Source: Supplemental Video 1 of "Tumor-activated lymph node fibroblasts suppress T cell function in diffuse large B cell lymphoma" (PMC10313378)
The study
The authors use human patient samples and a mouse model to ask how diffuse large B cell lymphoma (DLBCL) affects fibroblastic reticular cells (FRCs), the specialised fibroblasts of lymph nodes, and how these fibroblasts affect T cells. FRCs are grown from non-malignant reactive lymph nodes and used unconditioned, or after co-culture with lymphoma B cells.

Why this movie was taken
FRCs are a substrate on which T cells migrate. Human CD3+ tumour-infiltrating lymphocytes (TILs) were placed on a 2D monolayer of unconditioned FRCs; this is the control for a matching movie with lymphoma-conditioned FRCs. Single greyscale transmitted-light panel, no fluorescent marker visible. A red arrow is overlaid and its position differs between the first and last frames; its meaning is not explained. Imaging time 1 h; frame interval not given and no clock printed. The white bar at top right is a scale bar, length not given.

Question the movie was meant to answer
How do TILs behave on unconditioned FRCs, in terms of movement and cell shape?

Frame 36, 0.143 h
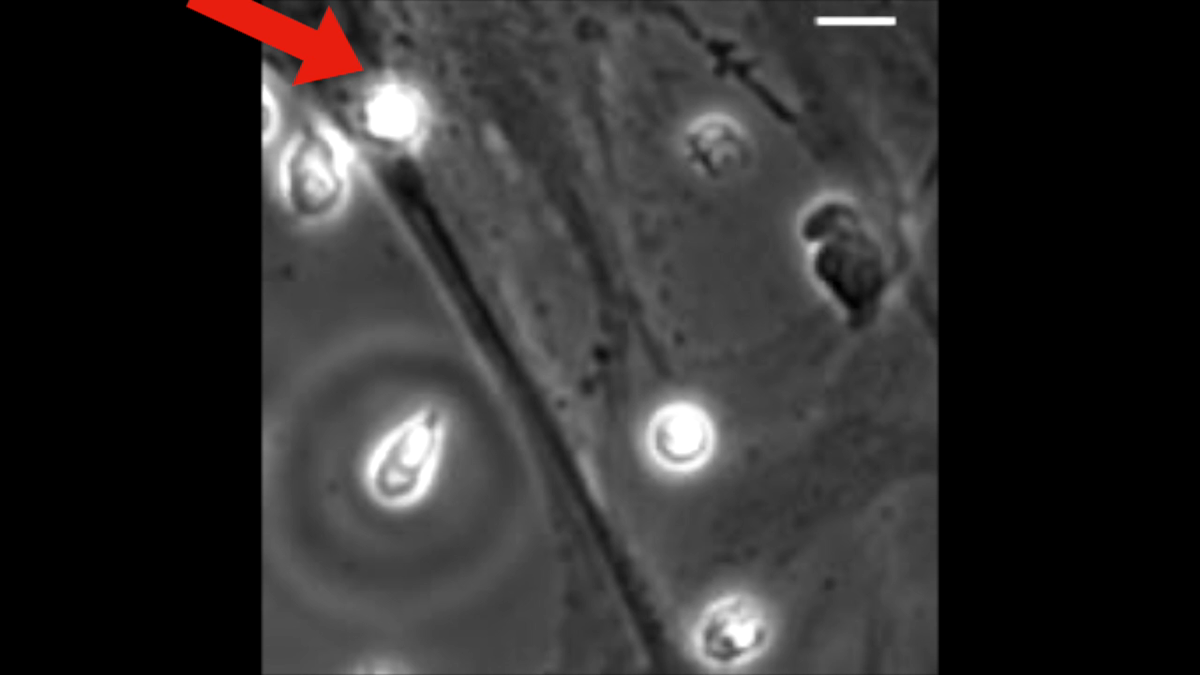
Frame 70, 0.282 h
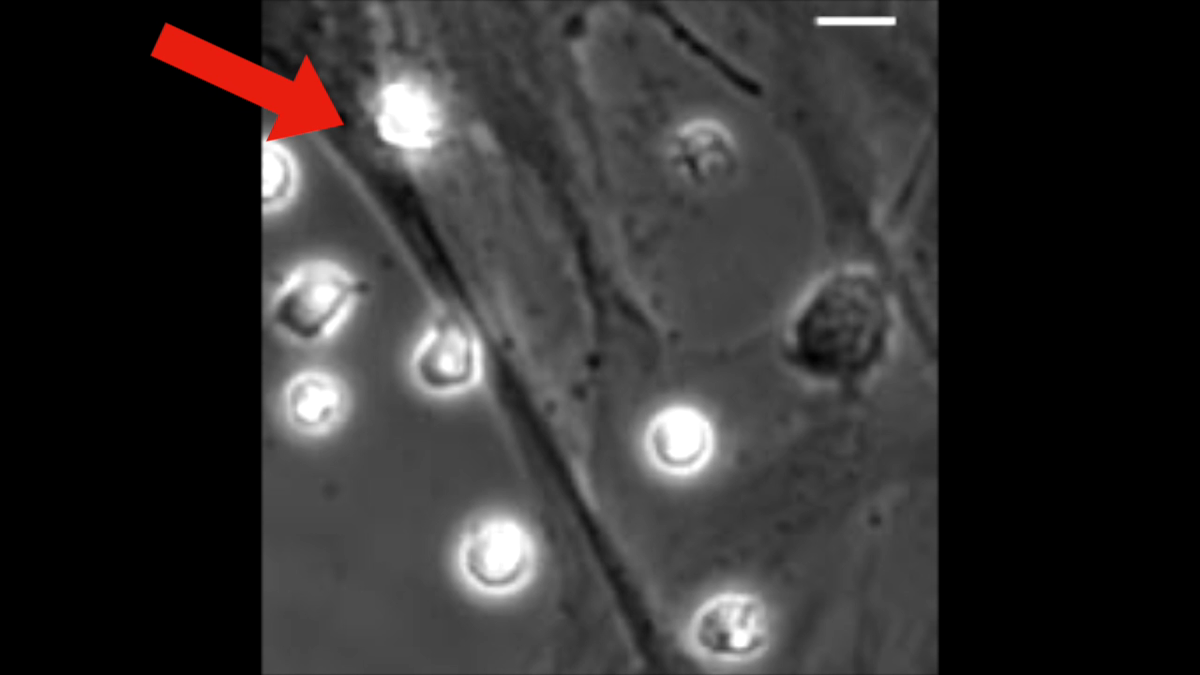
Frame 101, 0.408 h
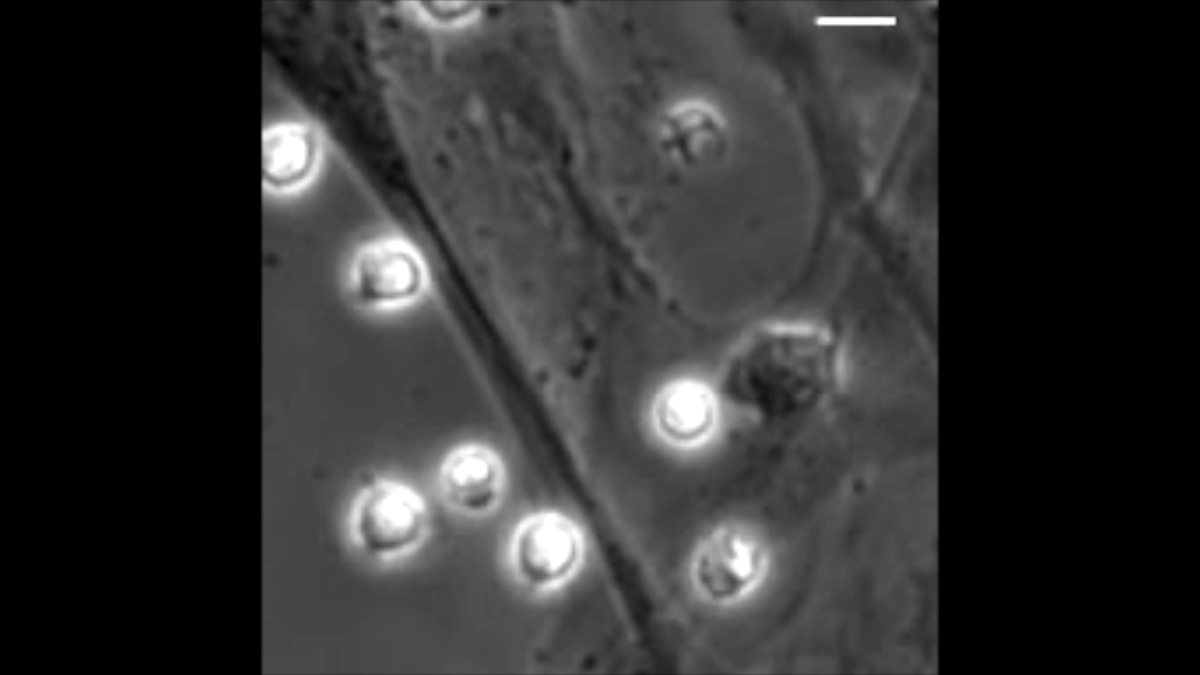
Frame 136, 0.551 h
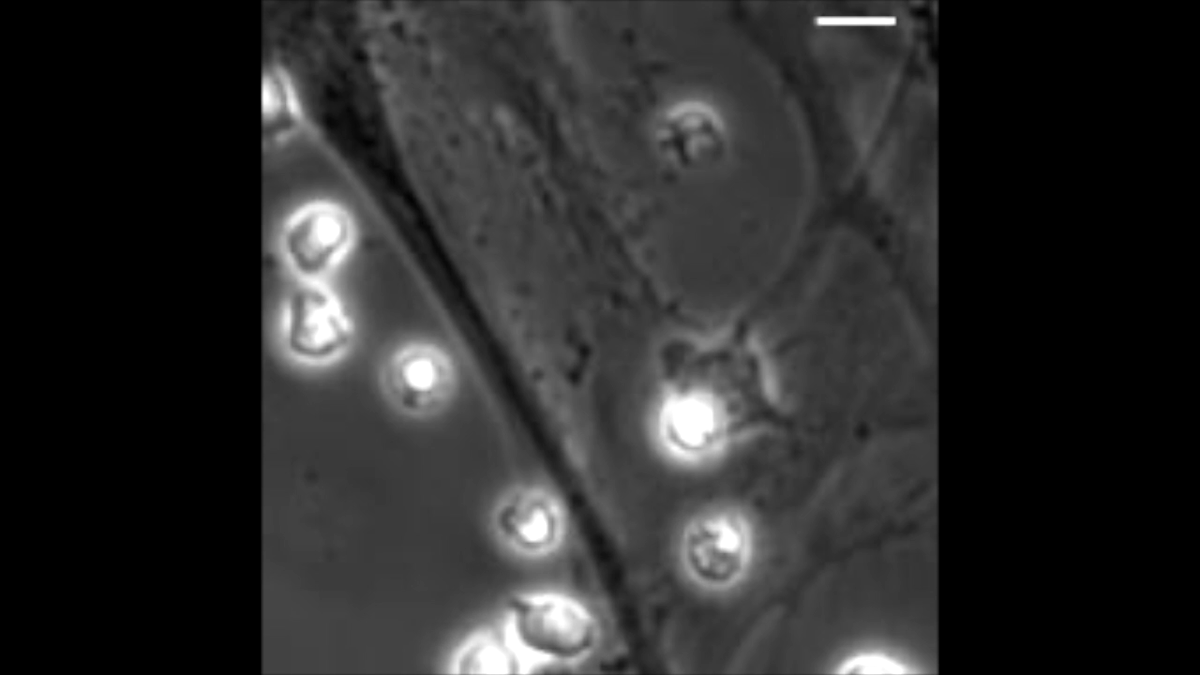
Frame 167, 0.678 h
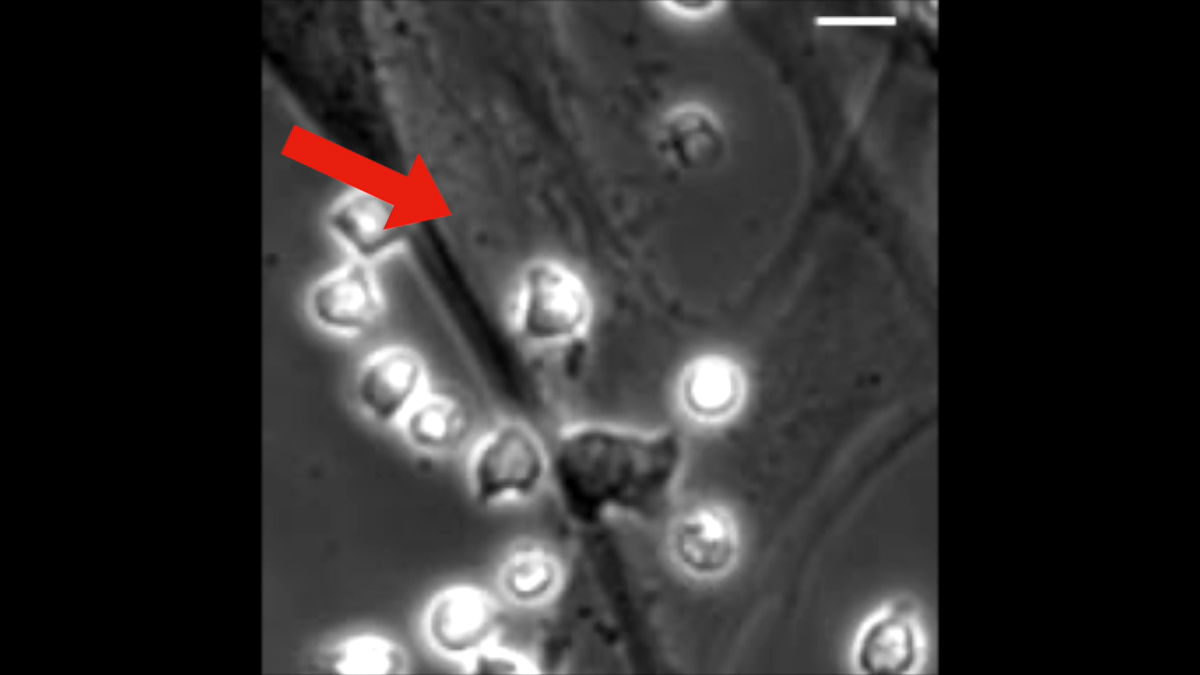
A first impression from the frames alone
One TIL switches repeatedly between phase-bright compact and phase-dark spread states. Seen: bright at 0.114 h, dark at 0.143, bright at 0.171, dark at 0.200, half bright and half dark at 0.229, then dark and ragged until about 0.69 h, and compact and bright by 0.714 h. The dark form covers clearly more area than neighbouring round TILs. Early switches happen within one sampled step of under 2 min. Established: in endothelial cultures, phase-dark lymphocytes are counted as lying below the layer. Inference: the half-and-half form at an FRC border fits a cell partly tucked under an FRC, testing entry several times before a stay of roughly half an hour. Flattening on top, or a different cell type such as a macrophage, would look similar. Reversible TIL entry beneath FRCs would be a mode of T-cell-stroma interaction not covered by the background.

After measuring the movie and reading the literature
One cell may duck under fibroblasts
In one film, one T-cell-sized cell flips between a bright rounded form and a dark flattened form and passes below another T cell; this fits slipping under a fibroblast and coming back out, but the film cannot show which side of the fibroblast it is on or prove it is a T cell.

The switching is real, but it is one cell in one movie. The tests that would place it under a fibroblast, a z-stack with labelled membranes and a CD3 stain, cannot be run on this file, and none of three other movies opened clearly repeats it.

Seen: the movie has 50 distinct images, one minute apart. The cell is bright, dark for two images, bright for one, dark for one, bright for one, half and half for one, then dark for 23, and bright again beside the long fibroblast border. Its centre grey level runs 164, 72, 49, 239, 54, 158, 142, 60 over eight consecutive images, while a neighbour stays bright. Darkness was measured in 17 of the 23 images of the long stay; in the other six it is pale or overlapped by a round T cell. The claim that the dark form is clearly larger was not borne out: 2,500-4,640 pixels against 4,370-5,320 for a round cell with its halo.

The most telling event is the dark cell's passage through the round T cell's footprint, with the round cell in front. The round cell shifts about 35 pixels in seven images. Against this, it was already drifting at about 2 pixels per image, tracking was poorer during overlap, and its rise in saturated area (peak 2,091) exceeds the earlier range (1,048-1,485) only moderately. So the dark cell probably lies lower than the round one. Whether a fibroblast lies between them is untested; a nudge also fits direct contact.

Going under a fibroblast edge and back is the best reading, about 50%. Flattening on top or in a gap is about 30%, another cell type 13%, two overlapping cells 6%. Cause and intent are untested.

The paper measures speed, distance, circularity and ICAM-1 dependence; Figure 7B and Supplemental Figure 6J, the panels for this experiment, do not show it, nor does the text read. Human T cells going beneath synovial fibroblasts is already published, as are leukaemic B cells beneath stromal cells and T cells crossing fibroblastic reticular cells in vivo. What is left as new is quick, repeated entry and exit on cultured lymph node fibroblasts, suggested by this one unlabelled cell. No difference between unconditioned and lymphoma-conditioned fibroblasts is claimed.

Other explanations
1) Flattening and rounding on top of an FRC or in a gap between FRCs: about 30%. For: thin cells look dark; ragged projections u14-u28; the neighbour's displacement fits direct contact. Against: whole-cell changes within one interval at borders; the half-and-half form.
2) A different cell type (macrophage, dendritic cell, contaminant) as sole explanation: about 13%. For: ragged, granular dark form; no marker. Against: bright forms at u4-u5, u8 and u35-u38 look like other TILs; T cells were negatively selected. A non-T cell could also go beneath an FRC.
3) Two cells overlapping or swapping: about 6%. For: several TILs nearby at u2-u4; u5 and u11 look two-lobed; 1 min sampling and an obscured u26-u31. Against: one body in most images; nearby left-hand TILs accounted for at u34-u35.
4) Focus, exposure or display artefact: about 1%; the round neighbour stays bright in the same images.

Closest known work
Nearest, opened: PMC4203966: human CD4+ and CD8+ T cells go beneath RA synovial fibroblasts (pseudoemperipolesis), counted at 12 h. Same: human T cells under fibroblasts. Differs: synovial fibroblasts, LPA stimulation, endpoint count. Left as new: only minute-scale entry and exit by one presumed TIL on lymph node FRCs, itself unproven.
PMC3487834 (opened): CLL B cells beneath stromal cells, endpoint.
PMC3878567 (opened): phase dark counted as just below endothelium; same optical criterion, different barrier.
PMC9715433 (opened, passages): T and B cells cross the FRC layer around HEVs in vivo.
PMC4755752 (opened): FRC-derived LPA and T-cell motility; nothing beneath a monolayer found.
PMC5431648 (abstract only): directional T-cell crossing of lymphatic endothelium.
Older non-open papers could not be checked.

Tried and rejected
Frame repeats: only 50 real images. Focus or exposure artefact: rejected. Automated dark-blob count across movies: no output twice, not used. Area at u32-u34: merges with the FRC border. 'Larger than round TILs': not borne out by the halo-inclusive comparison. 'Saturated area doubles': withdrawn, because the pre-contact range reaches 1,485 px. Sheet deformation: a lower TIL also shifts against the fixed neighbour (x 26 to 10, y 424 to 398 from u24 or u22 to u31), so small shifts mean little; the round TIL's x shift is in the opposite sense. Loss on conditioned FRCs: dropped as untested.

